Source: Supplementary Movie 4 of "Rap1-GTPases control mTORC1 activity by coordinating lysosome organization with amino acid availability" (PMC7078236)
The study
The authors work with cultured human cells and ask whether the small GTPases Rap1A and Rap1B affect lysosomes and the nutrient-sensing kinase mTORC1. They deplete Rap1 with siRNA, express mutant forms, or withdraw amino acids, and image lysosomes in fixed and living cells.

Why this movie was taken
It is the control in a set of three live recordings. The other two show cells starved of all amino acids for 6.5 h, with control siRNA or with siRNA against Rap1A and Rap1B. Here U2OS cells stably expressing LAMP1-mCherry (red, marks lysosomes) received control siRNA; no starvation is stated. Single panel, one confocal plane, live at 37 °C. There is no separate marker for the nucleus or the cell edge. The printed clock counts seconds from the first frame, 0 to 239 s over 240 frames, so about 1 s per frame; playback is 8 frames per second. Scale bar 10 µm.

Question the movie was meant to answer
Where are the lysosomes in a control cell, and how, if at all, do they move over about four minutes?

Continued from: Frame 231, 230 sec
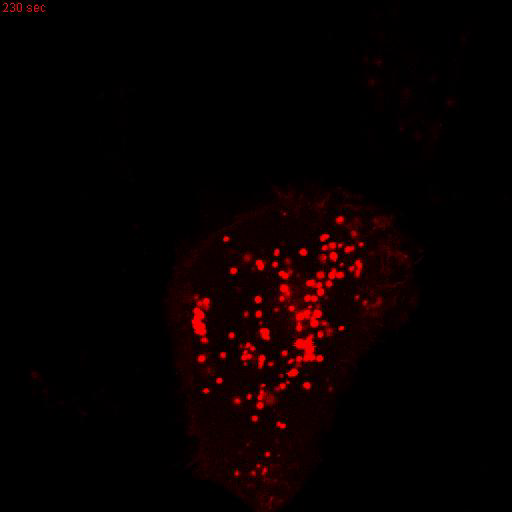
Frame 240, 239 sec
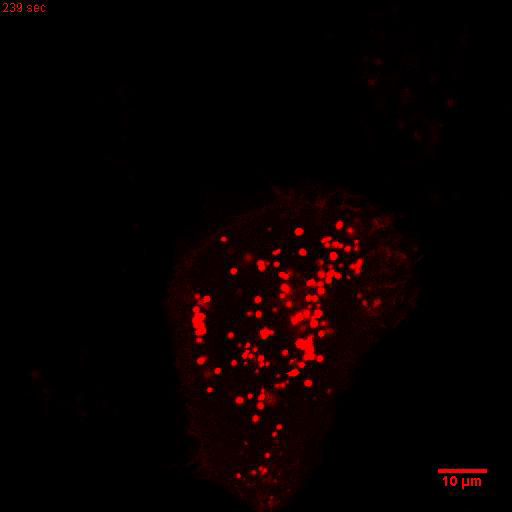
Lysosomes in this control cell keep their baseline to the end: a dispersed pool, mostly at rest, with occasional runs in either direction. Between the central stream and the upper margin, a dim LAMP1-positive organelle brightens between about 231 and 233 s, probably rising into focus. It then moves outward, covering about 3 µm between 234 and 236 s, and turns to follow the margin for a further 2–3 µm. Its speed, above 1 µm/s, and its outward course suggest a kinesin, though no motor or track is labelled.

In the taper, the pair that met by 230 s separates within about 2 s as the smaller member moves 1–2 µm toward the tip, so that contact was not fusion. Below the presumed nucleus, a resting lysosome steps about 2 µm inward, mostly after 236 s.

The largest cluster has stayed in place throughout. Over four minutes, opposing individual moves produced no perinuclear gathering: the mean distance of lysosomes from that cluster stayed near 17 µm. This gives the starved recordings a reference, but this control alone cannot reveal any role for Rap1 or report mTORC1 activity.

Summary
Lysosomes in this control U2OS cell form a dispersed pool. Most rest in the interior, while individuals make brief runs. In other work, kinesins carry lysosomes outward and dynein inward along microtubules (PMC9452499); here neither motors nor tracks are labelled. Runs of 1–2 µm/s, such as 5.5 µm by 6 s, 8–9 µm at 113–118 s, 6 µm at 170–174 s and 7 µm at 201–206 s, fit such transport. They are the exception: of lysosomes followed for 10 s, the median moved about 0.3 µm, about 14% moved more than 1 µm and about 4% more than 2 µm.

Directions are set organelle by organelle. Neighbours moved oppositely (38–46 s, 191 s, 214–218 s) and single lysosomes reversed (175–178 s, 224–230 s). Resting lysosomes could resume travel (130–138 s), so pausing is not permanent anchoring.

Groups also exchanged members: the curved group split after 30 s, the lateral group released a lysosome at 72 s, and the beaded row near the broad margin (123 s) separated by 138 s. The largest central cluster kept its place for the full 239 s, although a small lysosome joined its edge at 152–156 s and its outline loosened after 173 s. No perinuclear gathering developed, and opposing moves largely cancelled.

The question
Lysosomes are spread through the interior, extending toward the broad margin and into the taper, with few at the outermost rim. Most barely move; a minority run, pause and reverse over about 1–9 µm. The frames at 0, 57, 123, 191 and 239 s show the lasting dispersed layout, and the runs at 0–8, 72–84, 113–118 and 201–208 s show the movement.

The movie answers the question clearly for this plane of one cell, but only partly for control cells generally. Perinuclear position is inferred without a nuclear marker. The mean distance of lysosomes from the largest cluster stayed near 17 µm. Detected lysosomes fell from about 150 to 140, mostly through a loss in the taper (about 20 to 15), so a small local drift or focus change remains possible. In the companion recordings, the starved control cell holds its lysosomes in one compact central mass, while the starved Rap1-depleted cells keep theirs spread out; this cell resembles the latter in layout. Each comparison rests on very few cells. Amino acid starvation is known to move U2OS lysosomes to the perinuclear region over hours (PMC12849086), far longer than this movie.

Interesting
1. The largest cluster stays put while nearby lysosomes move. It may be tethered, perhaps to the ER, or held near the centrosome. I am confident that it persists, but not of the cause. Labelling the centrosome and ER, then adding nocodazole, would test this.

2. Beneath the upper margin, what appears to be one lysosome left the lateral group at 72 s and shuttled along the same corridor, with repeated rests and reversals, until at least 185 s. Lysosomes often touch or pass without lasting fusion (187 s, 232 s). The corridor may be a shared microtubule bundle on which opposing motors compete, and contact may allow brief exchange. The shuttling and separations are fairly certain; tracks and exchange are speculative. Two-colour dextran loading with labelled microtubules, in fast 3D imaging, would test both.

3. Dim LAMP1 signal at the broad margin changes. A patch brightens by nearly half to a peak at about 80–140 s, then fades below its starting level by 220 s, leaving a more filamentous pattern, while the nearby edge draws back by up to about 4 µm after 60 s. This could be surface LAMP1 in a ruffle that folds and flattens, perhaps supplied by lysosome exocytosis, or an overexpression effect. I am fairly sure of the change, not its source. A membrane dye, surface staining of endogenous LAMP1 and TIRF of a pH-sensitive reporter would help.

